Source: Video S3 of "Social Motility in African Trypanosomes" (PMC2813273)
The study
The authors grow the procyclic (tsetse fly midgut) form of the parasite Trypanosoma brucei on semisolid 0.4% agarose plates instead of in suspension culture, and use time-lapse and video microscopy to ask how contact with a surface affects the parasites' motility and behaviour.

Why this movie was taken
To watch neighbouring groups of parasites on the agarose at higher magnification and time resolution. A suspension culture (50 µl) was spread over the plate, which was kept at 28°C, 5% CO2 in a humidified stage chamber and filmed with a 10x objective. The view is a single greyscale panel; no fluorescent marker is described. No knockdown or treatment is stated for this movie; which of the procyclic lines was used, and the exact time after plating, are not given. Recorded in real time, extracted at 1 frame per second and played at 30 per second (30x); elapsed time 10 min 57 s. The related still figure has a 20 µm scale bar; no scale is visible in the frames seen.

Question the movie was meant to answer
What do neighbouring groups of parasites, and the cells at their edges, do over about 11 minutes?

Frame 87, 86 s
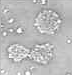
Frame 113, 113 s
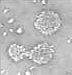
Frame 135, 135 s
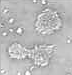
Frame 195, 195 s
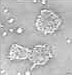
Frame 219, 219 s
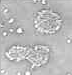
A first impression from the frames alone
Two communities merge slowly through a pinching neck that keeps a memory of the old boundary. Seen: a strand spans the gap at 58 s, clears at 60–62 s, reconnects, and pinches and widens within seconds to about 102 s. Two lobes return as late as 303 s, and a waist is still visible at 385 s before the oval of 401–406 s. Established: two freely joined liquid drops tend to round up into one. Inference: film pinning, cell-cell cohesion or flagellar activity holds the dumbbell open, and stirring eventually relaxes it. The community would then behave like a cohesive active material rather than a simple droplet.

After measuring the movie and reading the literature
Two parasite groups merge and round up slowly
In the one merger filmed closely, two groups of insect-stage trypanosomes join through a strand that forms and breaks for some tens of seconds, then take about seven more minutes to become one roundish group that is also caught on a speck of debris.

The tests that would decide the cause could not be run: no movie shows immobile groups or cell-free drops fusing, labelled groups mixing, or the liquid film itself. What follows is one merger of one pair, with one unmerged group as control.

The strand between the two groups comes and goes. A weakest-link measure finds it at 58 s, not at 60-62 s, weakly at 64 s, and lastingly from 82 s. The measure is imperfect: it misses a strand that Fig S1 shows at 30 s, and a second mask disagrees in several frames. The breaking itself is secure, because Fig S1, made from this movie, shows panels with and without the strand, and the authors write that it 'intermittently broke down and reformed'. This part is theirs. Once joined, the neck's frame-to-frame changes are no larger than jitter in the outline of the upper group, though that control is noisy.

The joined body then rounds over minutes. The waist grows from 0.40 of the smaller lobe at 60 s to 0.91 at 240 s and 1.00 at 380 s, with dips on the way. Aspect ratio falls from 2.4 at 100 s to 1.1 at 480 s while area barely changes. The figure has no panel between 85 s and 657 s, and its caption calls the merger rapid, so this time course is what remains unreported.

The 'memory of the old boundary' is weak. Lobes are visible at 303 s, but from 240 to 320 s the notch is mainly on the lower edge, beside a strand tying the group to fixed debris and also near the old neck. The two causes cannot be separated. At 380 s there is no waist. Other notches at 340 and 400 s lie on the far edge, and aspect ratio rises again at 520 s, so the outline also changes for reasons unrelated to the neck.

Video S1, at 10 minutes per frame, gives 5 more fusions: one rounds in about an hour, one stays oval for about seven hours, one parts again, and two become compact in roughly 30-50 minutes by eye. This does not establish a rule.

I favour active bridging followed by rounding of a thin film against pinning and friction, at about even odds; it is inferred. Adhesion or flagellar stress remains possible. The knockdown in Fig 4 does not test fusion.

A fast bridge followed by slow rounding is modelled for Neisseria, and active merging is reported in Flavobacterium. My limited searches found no fusion-shape measurement in trypanosomes. It is a new case of a known kind, of low interest without controls.

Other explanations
(1) Signalled merger through a multicellular pseudopod with directed cell entry (the authors' reading). For: strand before merger. Against: one close-up event; random contact is not excluded. It could hold for bridging without explaining slow rounding. About 0.2 as the whole explanation.
(2) Cohesive active material, with adhesion or flagellar stress holding the dumbbell open (first reader). For: slow rounding, lobes visible at 303 s. Against: neck fluctuation not above outline jitter, late notch confounded by debris. Untested by any perturbation. About 0.2.
(3) Artefact of codec or segmentation. For: tiny soft frames, two link measures that disagree frame by frame, two-second neck masks that scatter with threshold. Against: negligible drift, three thresholds agree on the 20 s maps, Fig S1 shows the same strand and dumbbell. About 0.1 for the merger as a whole, but likely for the neck 'pulsing' and the 385 s waist.

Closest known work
NEAREST OPENED: PMC2813273 (source): the same merger, with strand breaking and reforming. Left as new: only the time course of rounding from 85 to 657 s and the debris attachment, in one event.
PMC8132470 (opened by keyword): model of Neisseria microcolony fusion, bridge closing in seconds then slow rounding of the axis ratio, relaxation time scaling as R squared. Same two-stage form; differs in being pili-driven and simulated.
PMC8481357 (opened by keyword): Flavobacterium microcolonies merge actively, and an uncoupler reduces merging and leaves chains. Differs: gliding bacteria with matrix cores.
PMC7987620 (opened by keyword): T. brucei in thin fluid layers on agarose, stopped by the fluid border; no fusion passage found.
PMC13489481 (opened by keyword): model of T. brucei colonies with a liquid boundary; fingering, no group fusion found in the passages read.
PMC7387529 (spheroid fusion beyond the drop model) and PMC12636018 (particle-filled drops keep non-round shapes): not opened, abstracts only.

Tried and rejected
Brightness masks lost the right-hand and upper groups, so their shape numbers were discarded; their link calls at 64, 76 and 118 s are reported above because they disagree with the later measure. RMS masks with a wide halo inflated the neck and bridged an open gap. Two-second neck widths were kept only for the jitter comparison. The link measure drops out in some frames at 130-200 s (connected in 83%), taken as low contrast; real brief breaks are not excluded. Video S1 segmentation fails in some dark frames (such as 101, 105, 111, 120), which were not used. The 'pulsing neck' and the '385 s waist' were tested and not confirmed. An earlier wording, that rounding time depends on size, was dropped for lack of counts.

